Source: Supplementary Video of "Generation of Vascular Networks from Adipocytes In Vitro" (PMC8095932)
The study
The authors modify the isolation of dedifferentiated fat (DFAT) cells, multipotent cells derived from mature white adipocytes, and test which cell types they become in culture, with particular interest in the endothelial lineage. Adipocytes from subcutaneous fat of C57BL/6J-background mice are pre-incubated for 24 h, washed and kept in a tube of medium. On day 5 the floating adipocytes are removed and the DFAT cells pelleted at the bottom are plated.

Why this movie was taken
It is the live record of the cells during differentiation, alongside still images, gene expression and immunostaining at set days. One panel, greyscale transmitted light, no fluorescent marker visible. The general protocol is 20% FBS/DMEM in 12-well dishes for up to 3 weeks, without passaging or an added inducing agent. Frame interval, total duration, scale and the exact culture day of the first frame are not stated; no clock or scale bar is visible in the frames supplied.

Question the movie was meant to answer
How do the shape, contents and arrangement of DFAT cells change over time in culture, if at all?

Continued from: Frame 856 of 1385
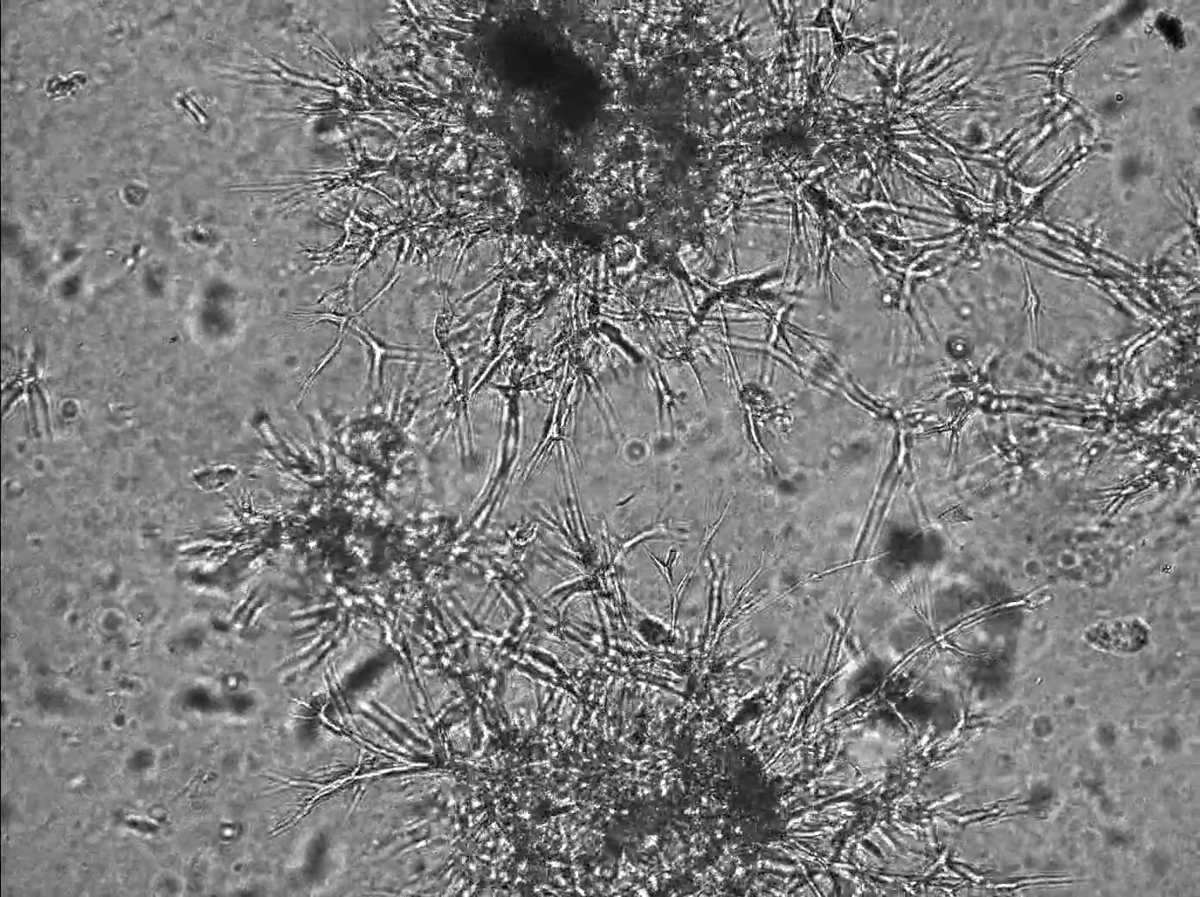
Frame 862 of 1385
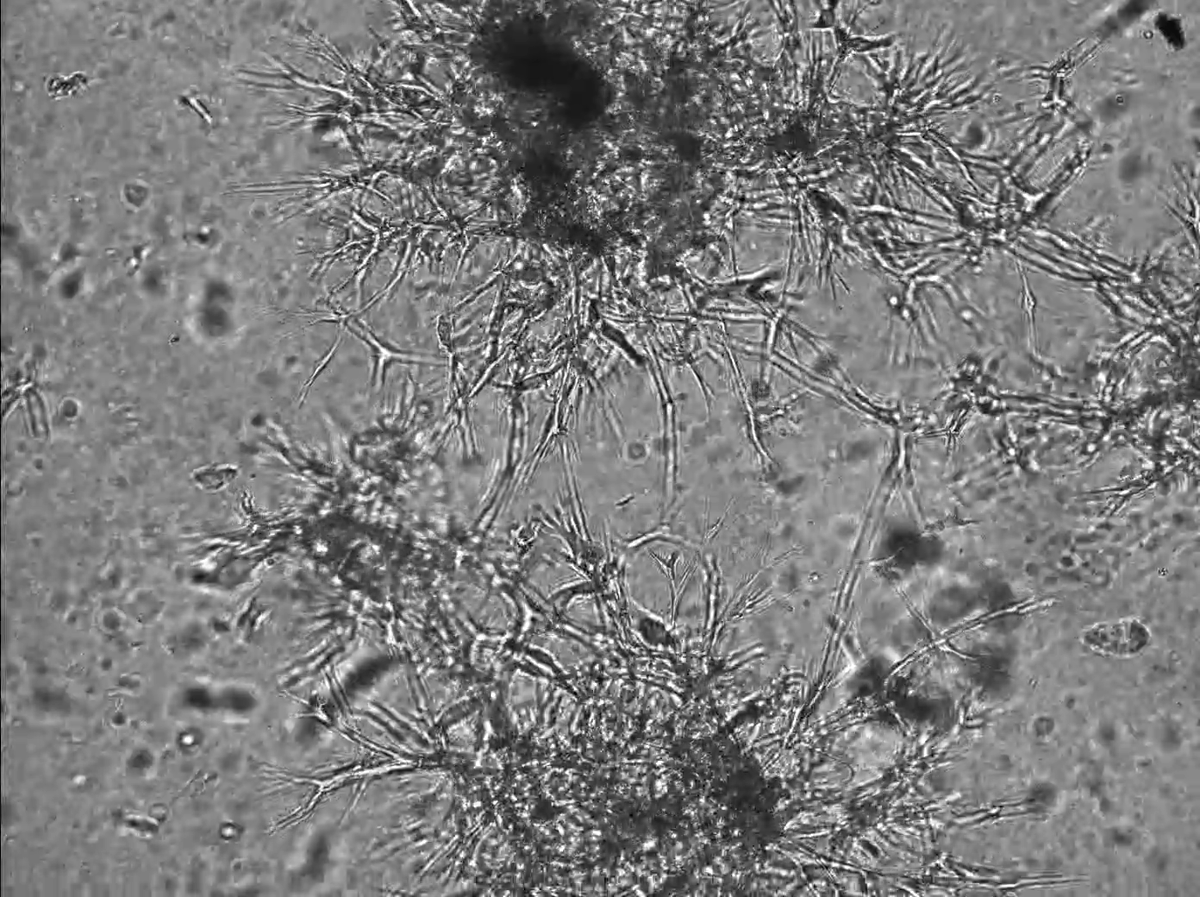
The mesh is closing its central gap by trial and error: some strands advance toward a partner, while others withdraw or break. One strand from the upper mass keeps lengthening through both halves of this short interval, and its tip stops just short of a curved arm of the lower star, so contact is not yet made. A much finer process from the lower star, which had reached the right-hand bridge, loses its middle stretch while a piece of its outer end still lies across the bridge. It therefore probably snapped or thinned under tension, or dipped out of focus, rather than pulling back from its tip. That bridge itself, descending from the Y-junction, now reads as one continuous strand into the lower star, which strengthens the link noted before.

The left star reshuffles its core and spikes with little net displacement, so its cells are rearranging rather than hauling the whole body. A round cell beside the right-hand cluster is no longer distinct by the end; it may have joined or flattened, and no division is resolved. Lineage stays open.

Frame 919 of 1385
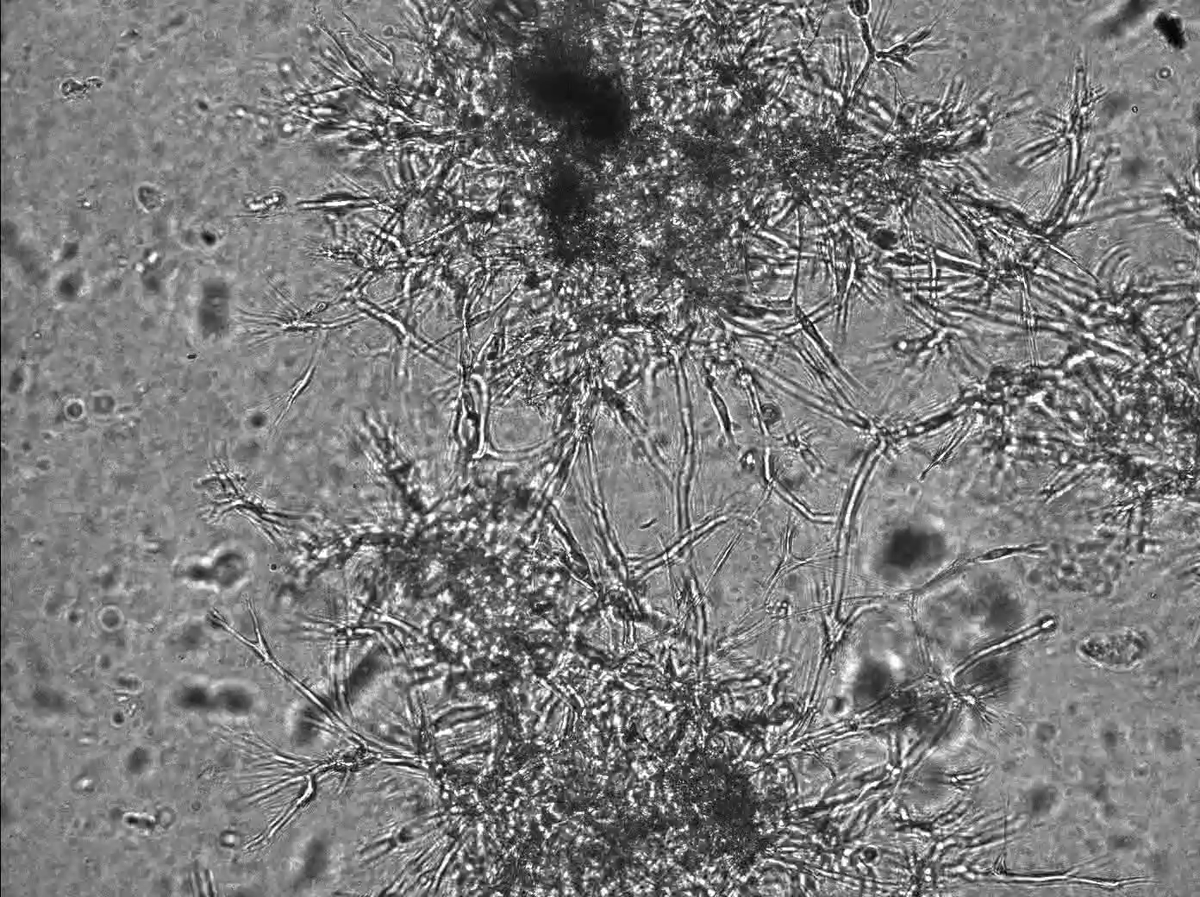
The central gap is being subdivided as separate strands become cross-linked, and the bodies at their ends close in on each other. The upper mass's long central strand reaches the lower star's curved arm early in this interval and then holds its course, although strands could still overlap without adhering. Beside it, a second strand descends and meets the left star's upper side midway through this interval. By the end it also curves into the neighbouring bridge, so new contacts are reorganised soon after forming.

The left star, which earlier mainly reshuffled in place, now shifts toward the lower star and their border fills in. Meanwhile the right-hand bridge thickens, and a kinked strand from the upper mass grows across the gap until it reaches it. Both changes fit continued actomyosin tension plus recruitment of cells along the strands. One of the left star's tips reaches a small oval body that is then no longer distinct, perhaps captured.

The upper mass's dense core advances toward the gap without spreading, as expected if it is hauled as a body, while the lower star's outer arms lengthen, so the mesh still expands while it contracts internally. No division or lumen is resolved.

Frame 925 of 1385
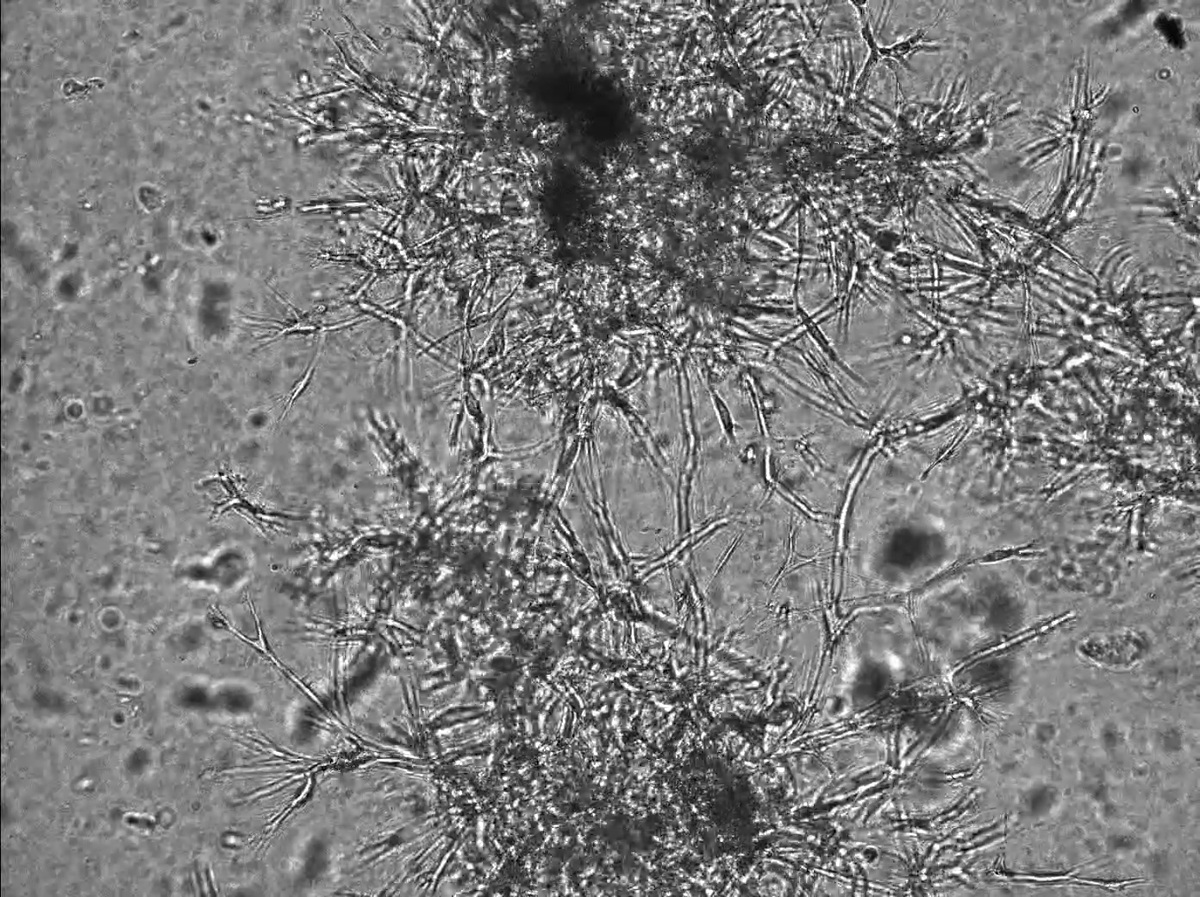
The mesh mostly holds its connections over this short interval while its free ends keep probing. The long central strand and right-hand bridge keep their courses, consistent with adhesive contacts that support balanced tension, though adhesion itself remains unproven. In contrast, the lower star's right arm changes little at first, then its rounded tip becomes slimmer and advances into open space, probably by renewed actin protrusion. A fine extension beyond the oblique strand in the central gap vanishes, either withdrawn or lost from focus.

The left star's cells continue to rearrange, with only a slight shift of its upper spikes toward the mesh. A faint link may now join it to the foot of the looped strand from the upper mass, which would add another bridge, but contact is uncertain. A round body beside the descending strand disappears early; capture, flattening or drift could explain that. Nothing here settles lineage.

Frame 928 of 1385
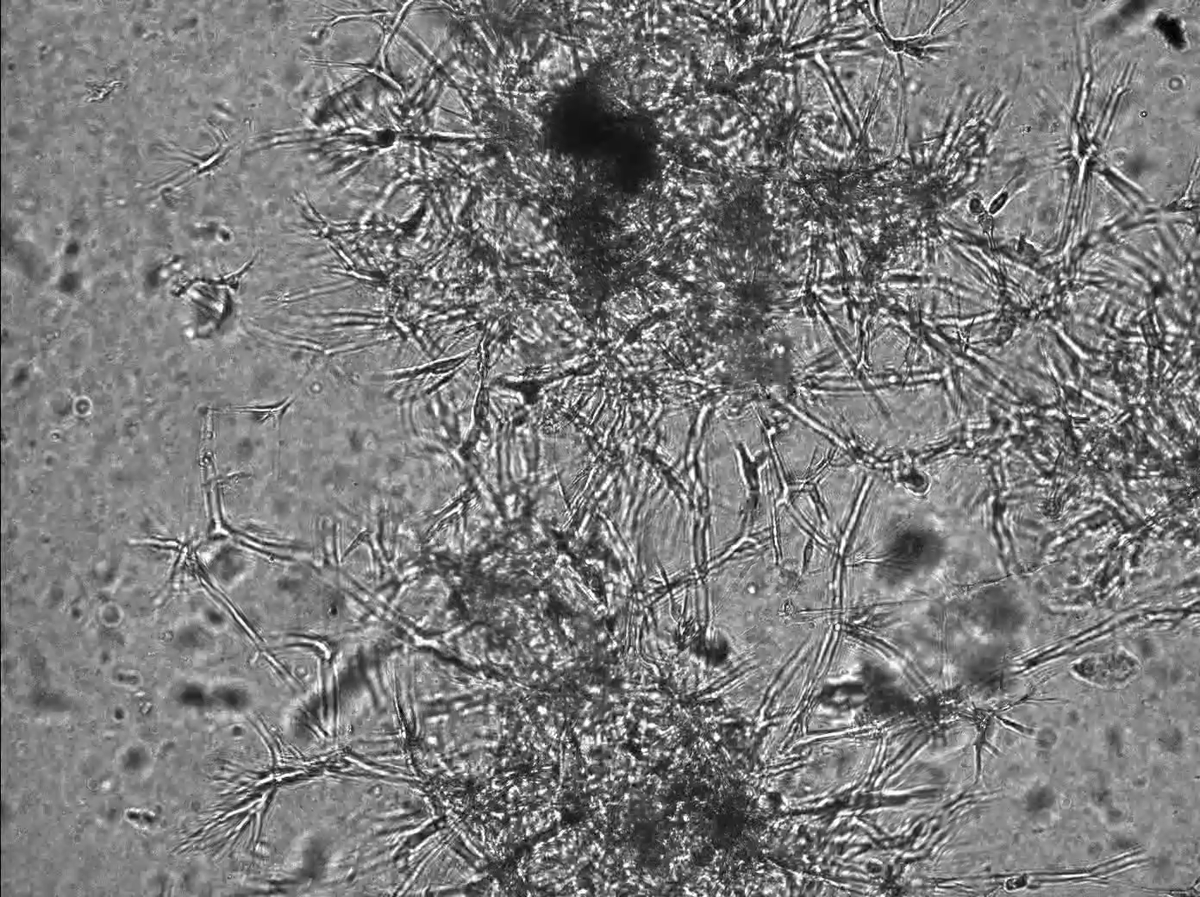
The upper mass and left star are now joined across a broad front, with the few bridges between them replaced by a bundle of roughly parallel, elongated cells. Fixed objects show it is the same field, but the change is abrupt beside the slow changes just before it, so recording was probably interrupted and the order and speed of events cannot be read. The upper core alone has moved as far toward the join in this one step as over roughly the previous 60 frames, so the missing time is probably of that order if the pull was steady.

The long central strand and the right-hand bridge remain recognisable, which supports lasting attachment, while the looped strand is lost among new ones. Existing links may have guided crawling cells, with tension aligning them; proliferation could also contribute, but no division is resolved.

The lower star's right arm now reaches the field edge, so its earlier probing probably became sustained outgrowth. To the left, branched and spiky cells occupy formerly sparse ground, having probably migrated out or spread from small clusters. Neither lumens nor lineage can be identified.

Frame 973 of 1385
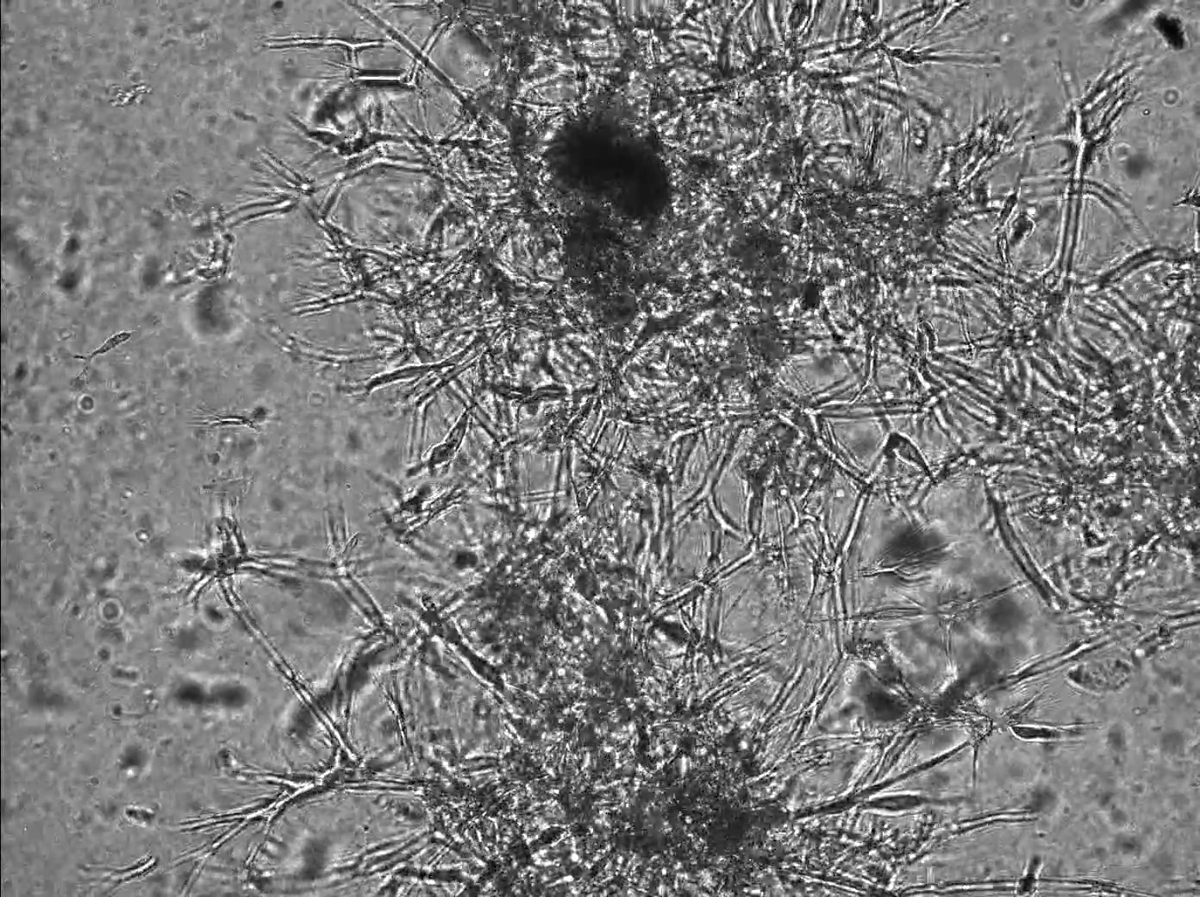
The network is now closing peripheral loops while the joined masses keep tightening. The right-hand mass sends a strand down until it meets, or at least overlaps, the lower star's long arm, and the left outpost's diagonal strand lengthens to the star's left arm. With its link to the left star, that strand makes a nearly triangular frame, while the outpost's thin upward process shortens, as expected if unsupported tips withdraw and load-bearing ones persist.

A spiky cell beside the upper mass is joined by one of its arms early and then drawn closer, suggesting capture followed by contraction. The mass's dark core drifts toward the join, and a grainy patch spreads from its lower edge into the gap, supporting continued inward pull.

Not all motion is gathering: a spindle-shaped cell separates from the small far-left cluster around mid-interval and remains alone, so cells can still migrate individually. Whether proliferation adds cells is unresolved, and spindle shape does not reveal lineage.

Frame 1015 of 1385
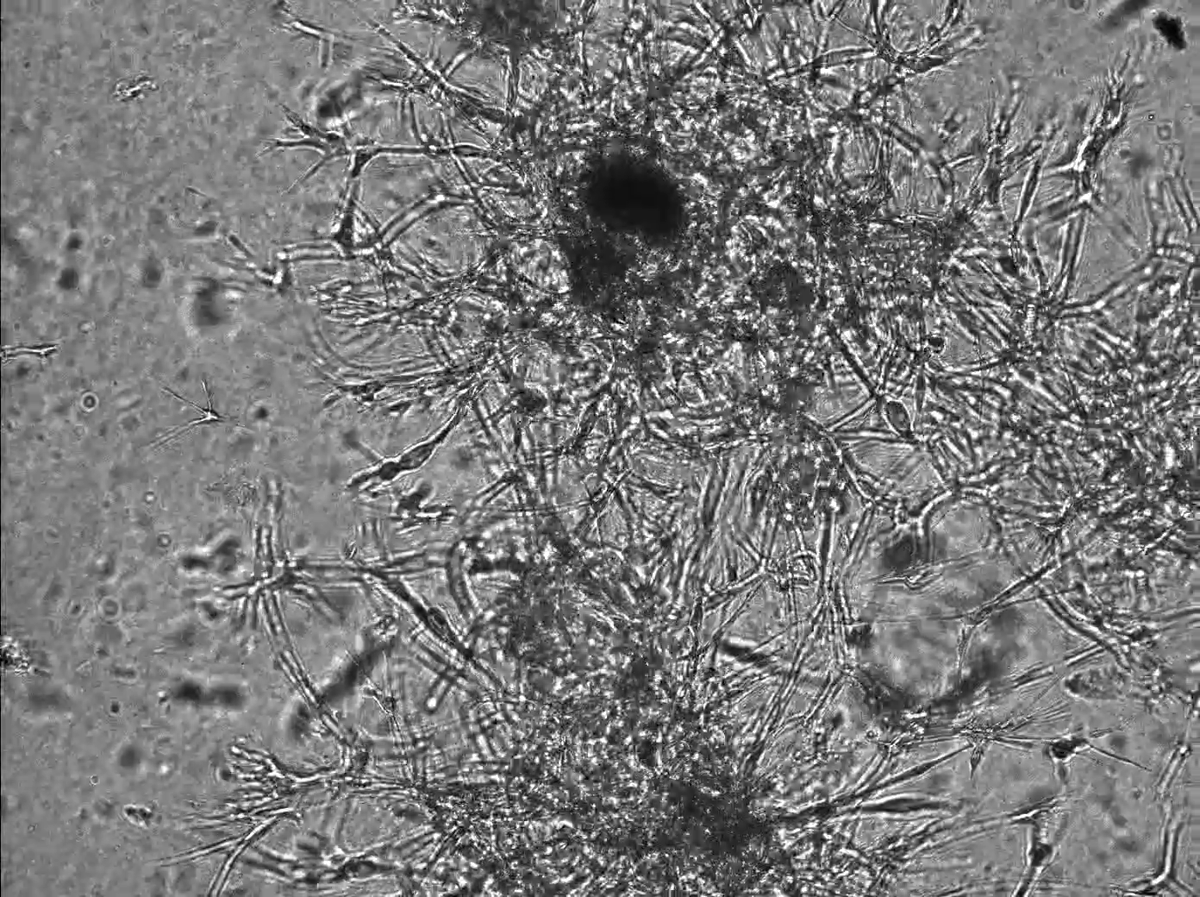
The network is pulling inward at several sites at once while individual cells still migrate through and away from it. The upper mass's dark core drifts steadily toward the join and rounds up. As the tissue behind it clears, a blurred fixed feature present at that field edge since the start shows through again, so the mass is probably vacating ground there rather than only stretching. The left outpost also moves toward the network, but its diagonal strand ends up bowed and its upward processes grow again. My tidy rule that unsupported tips withdraw while loaded struts stay taut was therefore too strong.

In the upper mass, a compact dark cell stretches along a strand by mid-interval, then advances toward the gap and ends as an oval body with a trailing tail, which suggests existing strands serve as migration tracks. The lone spindle cell appears to crawl on to the field edge, and another isolated cell nearby becomes three-pronged. New branched cells at lower right have probably migrated in; no division is resolved. Lineage remains open.

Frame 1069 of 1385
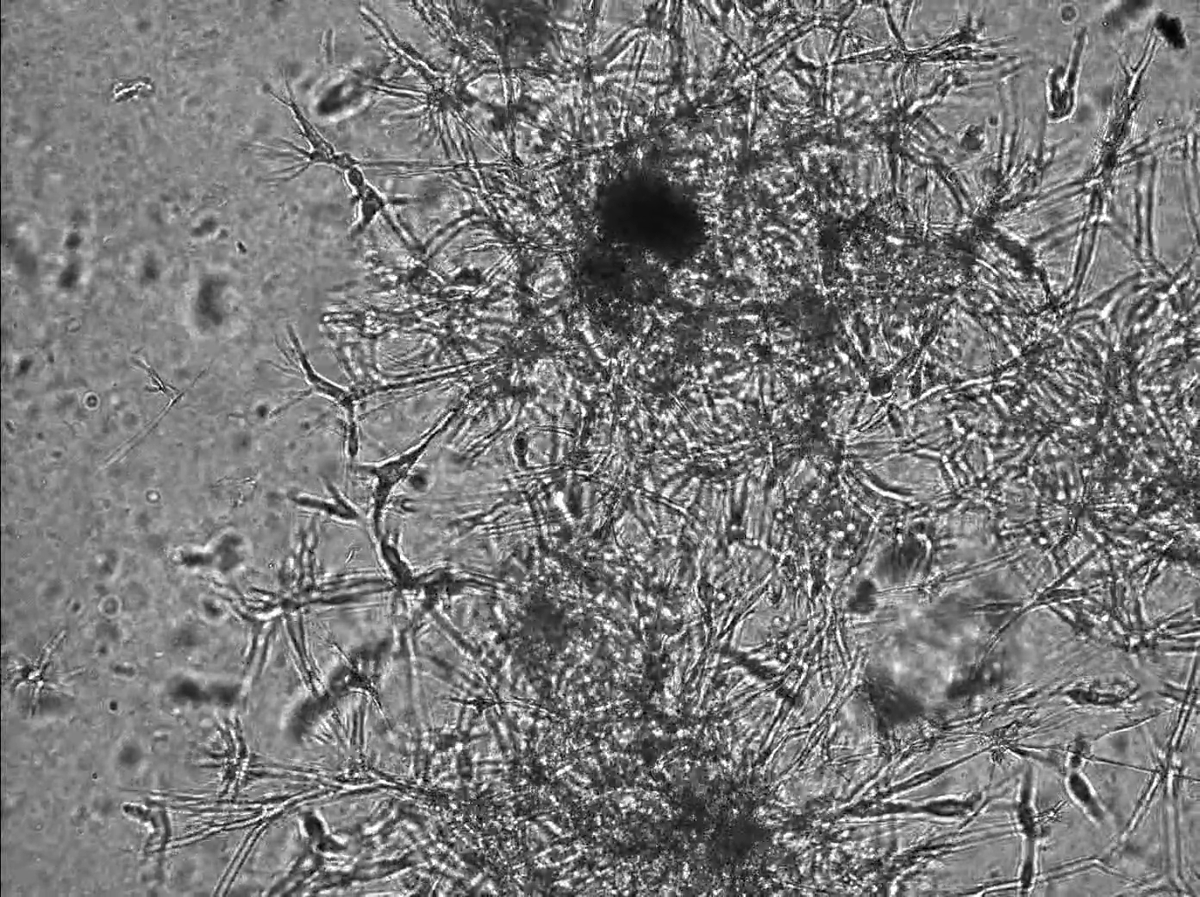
Cells along the left margin are closing another peripheral loop, this time from both sides. A thick strand from the upper mass barely changes at first, then branches and extends down around mid-interval, while a dark-bodied cell on the left outpost's strand reaches up. They meet or overlap in the second half, forming a zigzag chain of elongated cells. The outpost's bowed link to the lower star is lost as a continuous strand, and its upward processes shorten late, so the mesh is probably replacing connections rather than simply adding them.

The upper core still creeps toward the join, more slowly than the cells at the rim, which fits slow hauling of a heavy body. Two branched cells at lower right become slimmer and more bipolar, probably as they polarise to migrate. The isolated three-pronged cell shifts and grows a long process, and a small body at the far-left edge becomes spiky, so single-cell exploration continues. No lumen or division is resolved, and lineage stays open.

